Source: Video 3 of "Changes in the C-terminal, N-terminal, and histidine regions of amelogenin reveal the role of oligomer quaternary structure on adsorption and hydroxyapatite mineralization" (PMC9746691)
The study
Amelogenin is a protein critical to tooth enamel formation. The authors removed selected residues from recombinant amelogenin (wild-type rpM179) and tested how each variant adsorbs onto hydroxyapatite (HAP) crystals and affects mineralization. No cells are involved.

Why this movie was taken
It is one of a set, one protein per movie, at the same low protein concentration. Here the protein is H2, which lacks two histidines (H91 and H92) in the central region, at 15.6 µg/ml in 25 mM Tris-HCl, pH 8.0, ambient temperature. It is an in situ atomic force microscopy (AFM) recording of the (100) face of a single HAP crystal in liquid. There is no fluorescent marker; the brown-to-yellow colours are presumably surface height, brighter being higher, but no colour scale is given. Single panel; 36 frames; printed clock 0 to 93.57 min (on average about 2.7 min per frame). Time zero is when protein solution is injected into the liquid cell. Scale bar 200 nm.

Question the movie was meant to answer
Does H2 protein adsorb onto the HAP surface, and if so in what form, how much and how fast?

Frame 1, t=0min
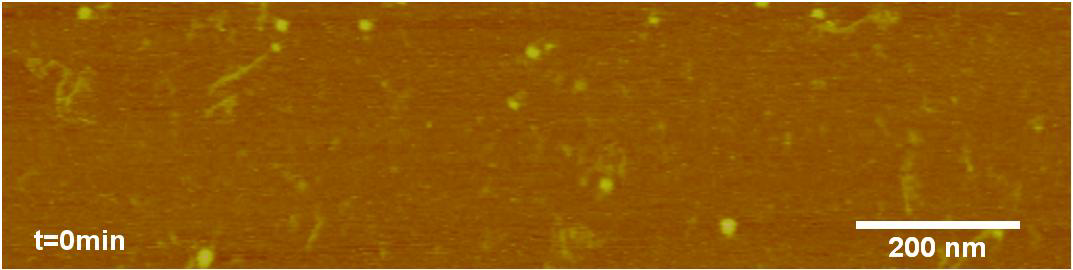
The system is one mineral face meeting one protein. Hydroxyapatite's (100) face presents calcium and phosphate ions to the solution, and amelogenin, the main protein of developing enamel matrix, can bind such faces and influence crystal growth. From other work, amelogenin has a histidine- and proline-rich middle and a charged C-terminal tail, which is thought to help it bind mineral. Mouse amelogenin exists at pH 7 as monomers plus large assemblies, and its central stretch, which includes residues 91 and 92, stayed unassembled even inside nanospheres (PMC3184955). H2 lacks two central histidines. At pH 8 these would be mostly uncharged, so their loss would not remove much charge attraction; it might instead alter local shape, hydrogen bonding or how the protein meets mineral. The experiment asks whether H2 still adsorbs, in what form and how fast.

At injection the crystal face is mostly bare and flat, without visible growth steps, and the close-up area is almost empty. A dozen or so raised particles, roughly 15–20 nm wide (broadened by the tip), and some low, strand-like patches up to about 100 nm long already sit on it. They could be residual material from crystal preparation or the first protein to land; height alone cannot tell. They set the baseline for judging later adsorption.

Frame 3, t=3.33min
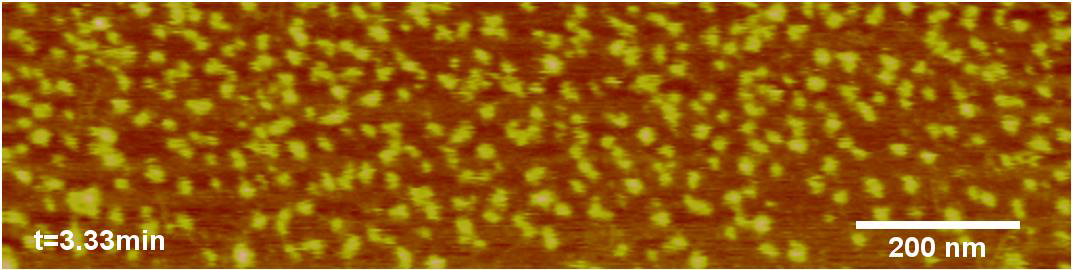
H2 adsorbs onto the (100) face quickly: within about three minutes the nearly bare mineral gains roughly 300–400 discrete particles, covering between a quarter and a third of it. Losing H91 and H92 therefore does not abolish binding. At 0.88 min, particles crowd one side of the imaged strip while the rest is still bare. This probably records protein arriving during the line-by-line scan, not a preferred crystal region, because by 3.33 min the whole face is populated.

Most particles are about 15–25 nm wide and separate, with some touching in pairs or small clusters. Such scattered landing suggests that many sites bind independently, rather than a film spreading from a few nuclei. Even with tip broadening, these are probably small oligomers more than single molecules, but whether they formed in solution or on the mineral is unresolved. Ragged edges along scan lines may mean some are loosely held. The darker background probably reflects height rescaling, not crystal dissolution.

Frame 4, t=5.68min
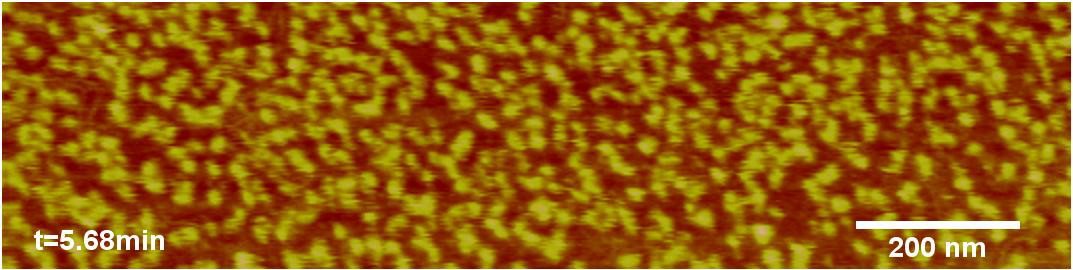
H2 continues to load onto the (100) face, mainly by adding new particles to bare mineral rather than by enlarging those already bound. Particles now cover roughly 40–45% of the surface and number perhaps 500, yet most remain about 15–25 nm wide and similar in height. This fits a single layer of similarly sized oligomers filling in, with little stacking.

Many particles from 3.33 min can be recognised in nearly the same arrangement, including the large cluster and several neighbouring pairs, so much of the adsorbed H2 stays put for at least a couple of minutes. Binding therefore looks stable on this timescale, although quick exchange of individual molecules within an oligomer would not be seen.

Landing is no longer even. The low strands present at injection still show in some open gaps, and their footprints carry fewer particles than the face as a whole, so H2 probably binds poorly there. Elsewhere particles touch in short chains and clusters. Crowding from random landing could explain this; attraction between neighbouring oligomers is possible but not shown.

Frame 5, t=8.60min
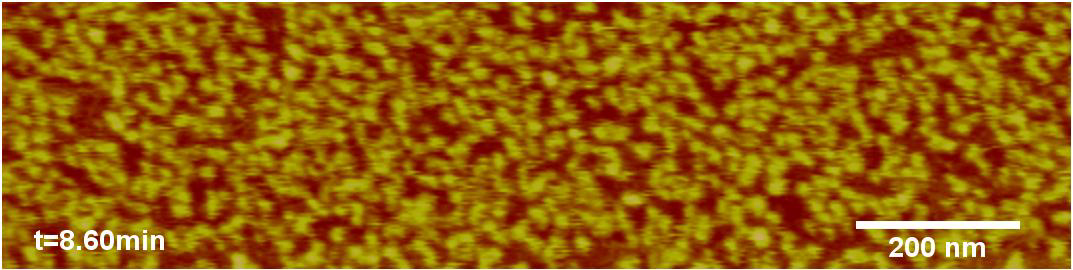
H2 keeps filling the (100) face, and its layer is changing from scattered particles to a crowded, partly connected monolayer. Apparent coverage rises to roughly 55%, though the tip's width inflates this. Bare mineral is now mostly reduced to pockets a few tens of nanometres across. The particles are still about 15–25 nm wide and similar in height, so new H2 is still going onto mineral rather than on top of bound protein.

Several earlier particles hold their places, including an elongated cluster and its neighbour, while new ones occupy much of the open mineral beside them. This supports stable attachment, although small shifts in shape could reflect local rearrangement or tip drag.

Coverage still gains about four or five percent of the face per minute, so free mineral is not yet limiting. The open pockets are not random, however: they coincide with the low strands seen at injection, including the looped strand near one end of the strip, far more often than chance placement would give. H2 therefore binds poorly on or beside the strands, because they mask the mineral or because the surface there differs.

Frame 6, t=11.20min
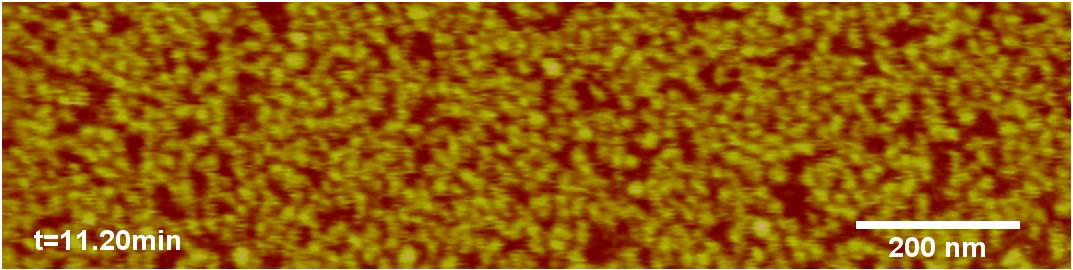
H2 is still adsorbing onto the (100) face, now mostly by fitting into leftover gaps. Apparent coverage rises to roughly 65%, and several long bare channels break into isolated pockets as particles appear inside them. The gain, about four or five percent of the face per minute, is close to that of the previous interval, so crowding has not yet clearly slowed loading, though tip broadening makes coverage uncertain.

The layer largely keeps its arrangement: the few tallest particles and several larger vacancies persist with a small common shift, best explained by scan drift. Several of the tallest sit where particles already lay at injection, so they predate the layer. Some clustered particles nearby look rearranged or more separate, which could mean local repacking, exchange or different tip contact. Most particles remain about 15–20 nm wide and even in height, so there is still no clear second layer or growth into nanosphere-sized aggregates.

Many of the persistent holes lie over the low strands seen at injection, so they are probably poorer binding sites. The large hole beside a tall particle near the scale bar has no visible strand beneath it and may simply not have been reached yet.

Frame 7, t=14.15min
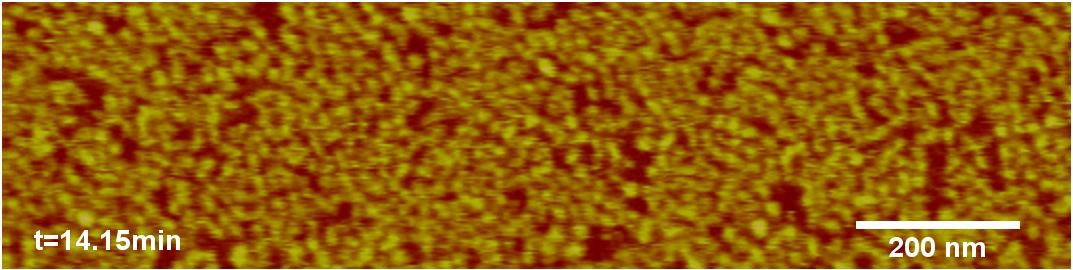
H2 is approaching a filled layer on the (100) face, and net gain slows sharply, confined to the remaining gaps. Apparent coverage rises only slightly, to roughly 70%, or under two percent of the face per minute. As vacancies become too small or too poor for another oligomer, this slowing is expected. The largest vacancy loses its upper arm as particles occupy it, yet its lower part stays open beside the same tall particle. No strand lay beneath it at injection, and its partial filling shows that at least some of that mineral can bind H2.

Filling is not uniform: another gap near the middle of the strip looks larger, and a particle beside it is no longer distinct. H2 may have detached or moved there, or been pushed aside by the tip; one frame cannot separate these. The clearest long gaps, including two near the scale bar, lie over strands seen at injection.

Neighbouring particles increasingly merge into short curved chains. Close packing or contacts between oligomers could cause this, but softer tip resolution would look similar. Heights remain even, with no clear second layer.

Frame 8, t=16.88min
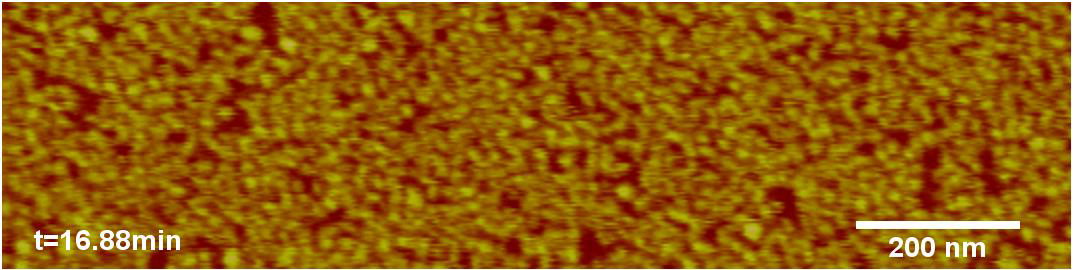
H2 has nearly filled the accessible mineral on the (100) face, and what continues is slow closing of gaps plus small local changes, with apparent coverage now about 75–80%. The mid-strip gap that looked wider at 14.15 min narrows by roughly a third as particles occupy part of it. Some of that mineral can therefore bind H2, and the earlier opening was partly temporary, whether from detachment, movement or tip contact.

Once the small common drift is allowed for, several other vacancies keep their places but shrink, while the two elongated gaps and the hole beside the tall particle persist. The elongated gaps and much of the mid-strip gap lie over low strands seen at injection, which probably slow binding there. Elsewhere, remaining spaces may be too narrow or awkwardly shaped for another oligomer, as expected for random packing of particles that move little once bound.

One formerly tall particle near the clock label appears lower at its expected position. It may have shed loosely held H2 or flattened, but tip contact could explain this too. No second layer is evident.

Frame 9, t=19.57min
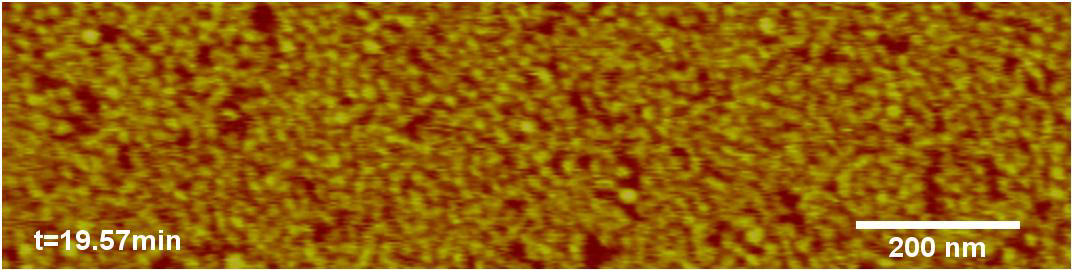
H2's layer on the (100) face is close to steady, with apparent coverage little changed at roughly 77–80%. Loading now continues at the edges of vacancies: the hole beside the long-lived tall particle thins to a slit, and the two elongated gaps stay in place but become narrower and partly interrupted. H2 can therefore still reach and bind parts of this mineral. The elongated gaps follow low strands seen at injection, so they are better read as patches where H2 binds slowly than as chance packing defects. Neighbouring oligomers spreading or shifting inward could also narrow them.

Most of the layer keeps its coarse arrangement, suggesting little large-scale movement, although many small particle contacts differ and could reflect exchange, local repacking or tip contact.

A handful of particles now stand out above their neighbours. Most of the tallest sit at the positions of particles present at injection, after allowing for drift, so they did not grow on top of the layer; they stand out because the surrounding protein has become more even in height. They are no sign of a second layer.

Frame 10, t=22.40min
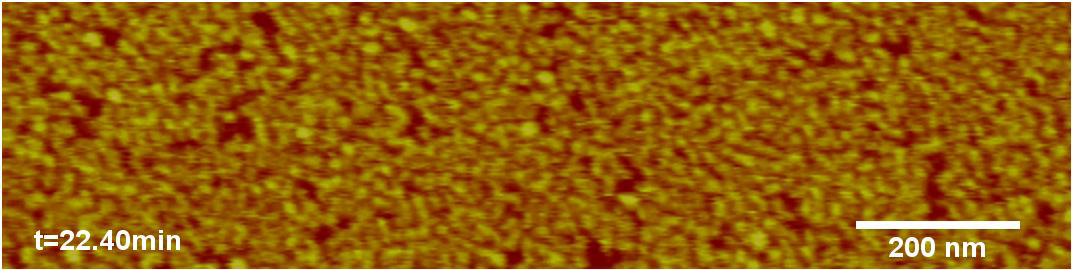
H2's layer on the (100) face is now close to a plateau: apparent coverage stays near 80%, so any net loading is too small to separate from scan-to-scan variation. The largest vacancies, including the two elongated gaps, keep their places. In one left-hand cluster of holes, the upper slot looks slimmer, while the lower pocket is at least as open as before and still borders the same small particle. This suggests that bound H2 largely blocks further landing without locking every neighbour in place.

The tallest particles differ in height between scans: those beside a mid-strip vacancy and the upper-left hole are lower than at 19.57 min, while the one beside the clock label is higher. Yet all keep their positions, and most match particles seen at injection. They are therefore lasting objects whose measured height fluctuates, from loosely held H2 coming and going or from changing tip contact. Among ordinary particles, a high spot in one scan is often not high in the next. The similar height of most particles still fits a single layer of oligomers.

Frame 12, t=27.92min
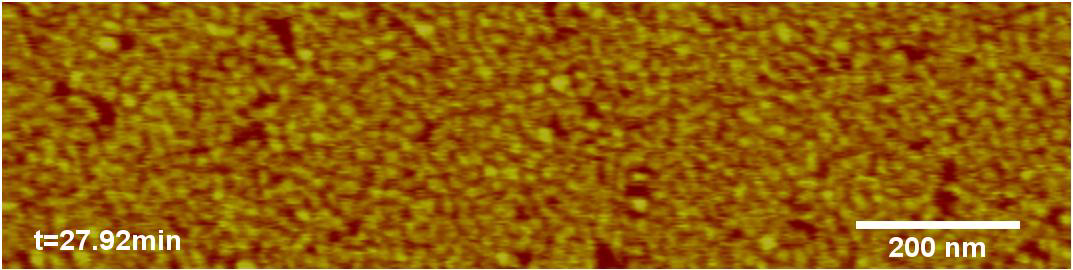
H2 is still slowly repairing vacancies in its nearly complete layer, so the plateau noted at 22.40 min is not a full stop. Once the common drift is allowed for, a mid-strip gap is mostly filled by 25.22 min and stays filled, the lower pocket in the left-hand cluster of holes largely closes over the whole interval, and the elongated gap near the scale bar is split by a particle in the last scan. Apparent coverage rises at most a few percent, to slightly above 80%.

Filling is local and uneven: in that left-hand cluster, a neighbouring hole stays open as a curved void while its adjoining slot shrinks to a pit. The curve follows a looped strand seen at injection, so poor binding there probably keeps it open. New H2 landing, or bound oligomers shifting into the space, could both fill the rest.

Several tall particles, including two mid-strip and one beside the upper-left hole, persist through successive scans. Each lies where a particle already sat at injection, so they are residue or the earliest-bound protein rather than later-grown oligomers. There is still no second layer.

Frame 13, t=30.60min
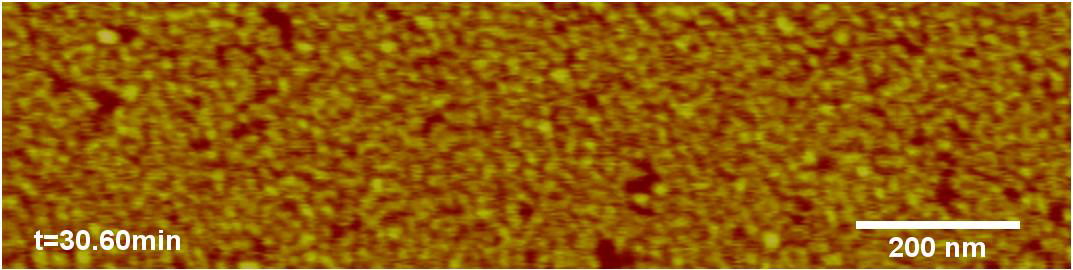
H2's layer stays near its plateau, but local loss or movement of protein now offsets some of the slow repair. Apparent coverage remains slightly above 80%, and most vacancies and coarse packing persist after allowing for a small common drift.

The curved void in the left-hand cluster broadens at its upper end into a forked gap, while a particle occupies part of its lower flank. The particle beside it holds its place, so this looks like local repacking or exchange where H2 is loosely anchored over a strand. A gap lower in the strip roughly doubles as the material above it becomes indistinct, though the small particle below remains, lower than before. The gaps near the scale bar and lower edge widen too. H2 may have detached or shifted at these sites, but because several open in the same scan, a change in tip contact could contribute.

Both tall mid-strip particles present since injection keep their places; one measures lower and the other about the same. The one beside the upper-left hole stands out more. There is still no second layer.

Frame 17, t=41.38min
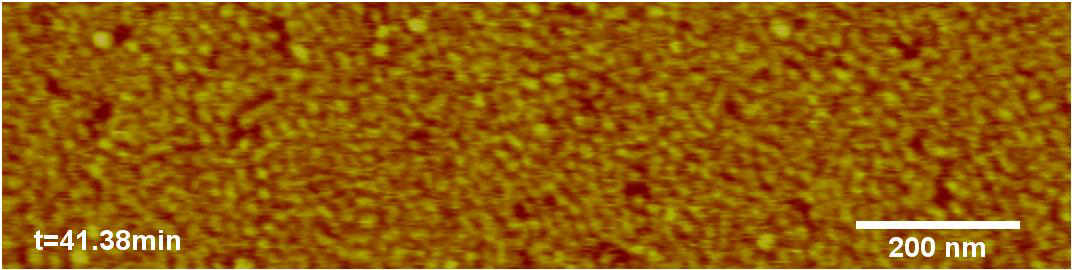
H2's layer resumes slow net repair: the largest vacancies shrink while apparent coverage rises at most a few percent, to perhaps 85%. The lower mid-strip gap that had enlarged at 30.60 min is already smaller by 33.30 min and ends as a small pit, so that loss was temporary. The small particle below it, present since injection, is no longer distinct from 33.30 min through 41.38 min; it has probably detached, been displaced or flattened. The larger hole at the strip's lower edge persists, then breaks up unevenly and is partly filled by 41.38 min. Near-saturated mineral thus still accepts H2, though bound oligomers shifting inward could also contribute.

Repair is not steady. The left-hand forked void changes outline from scan to scan and is still broad at 38.65 min, before breaking into separate pits. The gap near the scale bar is bridged differently each time but never closes. These stubborn openings overlie strands seen at injection, where H2 probably exchanges or shifts most visibly, with tip nudging possible.

The tall particle beside the upper-left hole, also present at injection, holds its place throughout. Such particles remain too sparse for a second layer.

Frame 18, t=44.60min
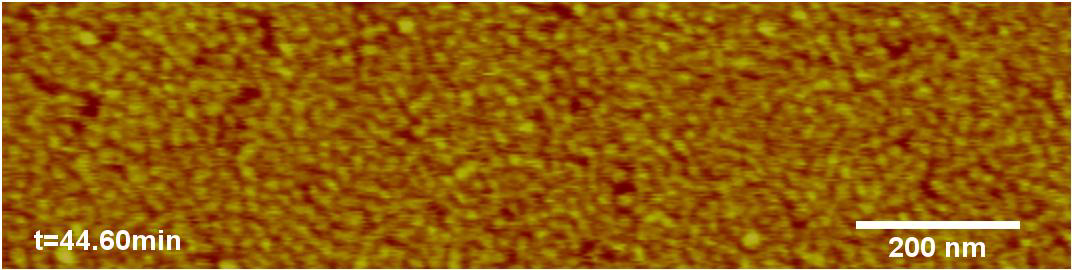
H2's layer on the (100) face stays near its plateau, at roughly 85% apparent coverage, with local filling and opening nearly in balance. After allowing for the small common drift, the left-hand void shows both at once. Its lower pocket, broad at 41.38 min, is now largely occupied and reduced to separate pits, while the slanted slot above becomes shorter but wider. Oligomers bordering the void have probably shifted or exchanged, since simple landing of new H2 would fill space without widening the slot; tip nudging remains possible.

The gap near the scale bar narrows and the hole beside the upper-left tall particle shrinks, whereas two holes at the far left become more nearly joined. Change is easiest to see at these openings, but the fine particle pattern away from deep vacancies also differs from the previous scan at least as much, so rearrangement or scan noise is not confined to vacancy edges.

That upper-left tall particle stays in position but stands out less, so its lasting position is better supported than its constant height. It may have lost loosely attached H2 or flattened, or tip contact may have changed. There is still no second layer.

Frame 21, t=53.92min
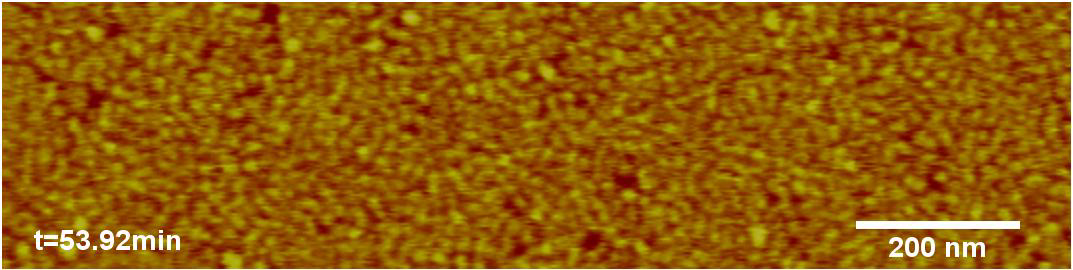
H2's layer stays at its plateau, roughly 85% apparent coverage, while oligomers around the remaining vacancies keep shifting or exchanging. The two far-left holes show this best: they are separate at first, join into one channel by 50.65 min, then part again as the lower arm mostly fills. Protein bordering a vacancy can thus leave or move and be replaced within about three minutes, although tip nudging could contribute.

Elsewhere the changes go both ways. The left-hand slanted slot lengthens at 47.60 min, then shrinks to a short slot, and the gap near the scale bar widens before shrinking to a small pit. The mid-strip hole persists, and a particle reappears below it at 53.92 min where one had been missing, so that spot has been reoccupied or its particle has risen again. The vacancy near the lower edge enlarges until 50.65 min, then shrinks.

The upper-left tall particle stands out again, so its earlier dimming probably reflected tip contact or loosely held H2 rather than permanent flattening. Another particle present since injection, below the upper slot, looks taller at 47.60 and 50.65 min and is lower again at 53.92 min. Such isolated height changes form no second layer.

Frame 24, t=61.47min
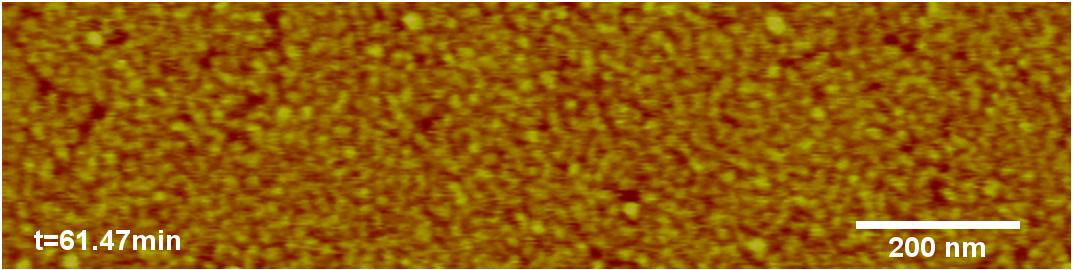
H2's layer stays at its plateau, roughly 85% apparent coverage, with openings and fillings now nearly cancelling. The larger far-left vacancy regains a lower arm by 56.78 min, stays elongated at 59.32 min, then is pinched by protein at 61.47 min. Because protein nearby had only recently filled this area, binding at such edges appears reversible or mobile; repeated tip contact could also reopen a weak spot.

Elsewhere, the vacancy near the lower edge shrinks and is almost gone, and the mid-strip hole briefly widens before narrowing to a slot above a particle that becomes more prominent. A small opening left of mid-strip is clear at 59.32 min and persists, while the left-hand slanted slot broadens again, so its earlier closure was not lasting repair. Local exchange or shifting of oligomers best fits these opposite changes.

The upper-left tall particle and two along the upper edge hold their places, suggesting firm attachment, but still no second layer forms.

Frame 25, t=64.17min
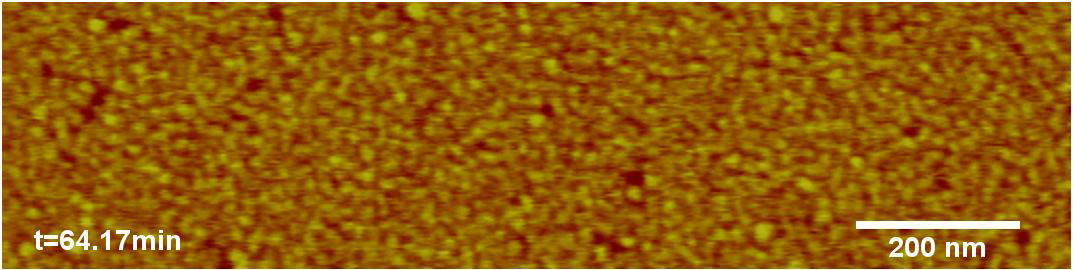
H2's layer stays at its plateau, roughly 85% apparent coverage, and vacancies are still being filled in some places while others open. After allowing for the common drift, the left-hand slanted slot shrinks to a compact pit and the small opening left of mid-strip largely disappears, so bound protein has landed in or shifted into both. In the opposite direction, a new pit appears near the middle of the strip, beside a distinct particle, and the mid-strip slot opens back into a broader hole as the particle below it becomes less prominent.

In the larger far-left vacancy, the upper pit persists, the middle becomes a more distinct pit, and the lower tail breaks into smaller gaps, while a separate hole below enlarges. Local repacking or exchange of oligomers would redistribute empty space this way, though tip nudging remains possible. The tall upper-left and upper-edge particles keep their places, and most of the layer remains even in height, with no second layer.

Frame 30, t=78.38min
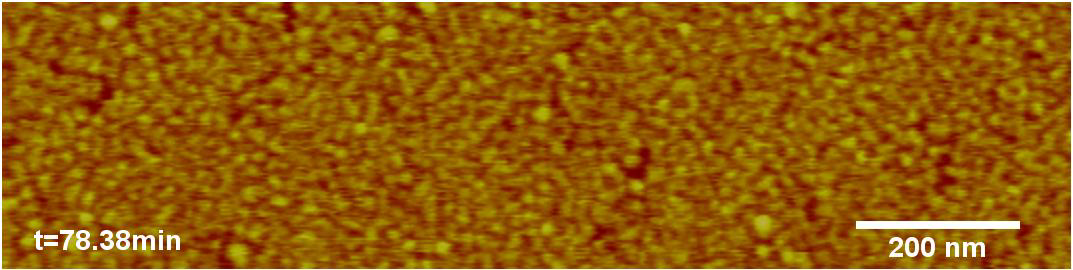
H2's layer stays at its plateau, slightly above 85% apparent coverage, with protein still exchanging or shifting around the same few vacancies. The hole beside the upper-left tall particle, open for most of the movie, is still clear at 67.07 min, narrows from 70.03 min and is nearly closed at 75.72 min, but a smaller pit shows there again at 78.38 min. That mineral can therefore take H2, whether newly landed or moved inward from the edge, yet its hold is not lasting so far.

Other sites also go both ways. In the far-left vacancy, the lower tail and the separate hole beneath fill by 67.07 min, yet its upper pits join into a hooked channel by 70.03 min before partly separating. The mid-strip hole narrows, broadens and ends hooked around a particle, while a gap above the scale bar lengthens in the last two scans. Tip nudging may contribute.

One particle beside the clock label catches the eye by 75.72 min, but it lies where a particle already sat at injection, so it is not a new arrival. The long-lived tall particles stay fixed, and there is no second layer.

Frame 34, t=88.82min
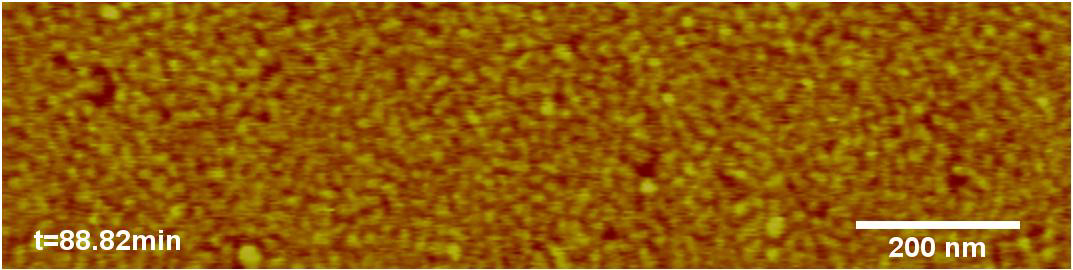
H2's layer stays at its plateau, just under 90% apparent coverage, and most vacancies keep being reshaped with little net gain. Protein occupies part of the mid-strip vacancy, turning its hooked outline at 78.38 min into a compact pit by 84.12–86.50 min, before it broadens again beside the same particle at 88.82 min. The elongated gap above the scale bar changes outline between scans and ends somewhat smaller. One site does fill: the hole beside the upper-left tall particle, open at 81.45 min, closes almost completely by 88.82 min.

The far-left hooked void slims at 84.12 min and is broad again by 86.50 min, with little overall change in area. A pit near the lower edge is clear at 81.45–84.12 min and then shrinks. Oligomers at these sites probably still shift or exchange, with tip nudging possible.

The tall particles beside the clock label and the scale bar keep the places they held at injection. Long after the mineral nearly filled, H2 still builds no second layer. In the same study's H2 movie at 125 µg/ml, tall worm-like aggregates do spread over a similar first layer, so binding on top of bound protein is weak at this concentration rather than impossible.

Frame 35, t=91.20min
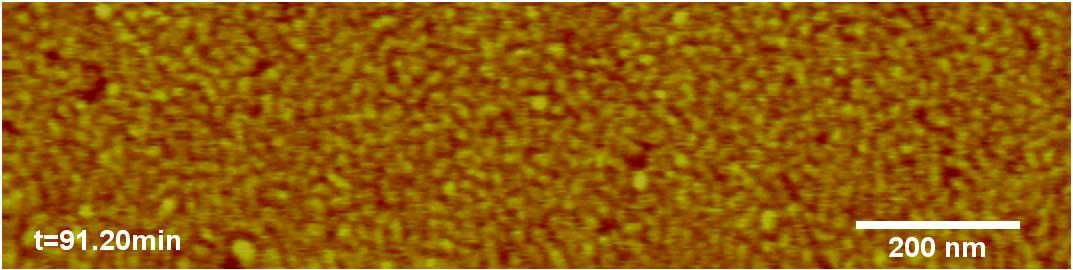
H2's layer stays at its plateau, just under 90% apparent coverage, and the visible changes over this scan are small. After allowing for the common drift, the far-left curved void keeps its place and hooked outline but looks slightly slimmer. A particle on its outer side stands out more, which could mean local rearrangement, added H2 or different tip contact.

Below that void, a shallow dip at the strip's left edge becomes a clear pit, suggesting that an oligomer left or shifted there, though tip nudging could do the same. The mid-strip vacancy changes to a slanted hole above its persistent particle without gaining area. Meanwhile, the pits near the lower edge and above the scale bar become less distinct.

These opposite changes fit continued local exchange or repacking without detectable net loading. The tall particles, most of them present since injection, hold their positions, and there is still no second layer.

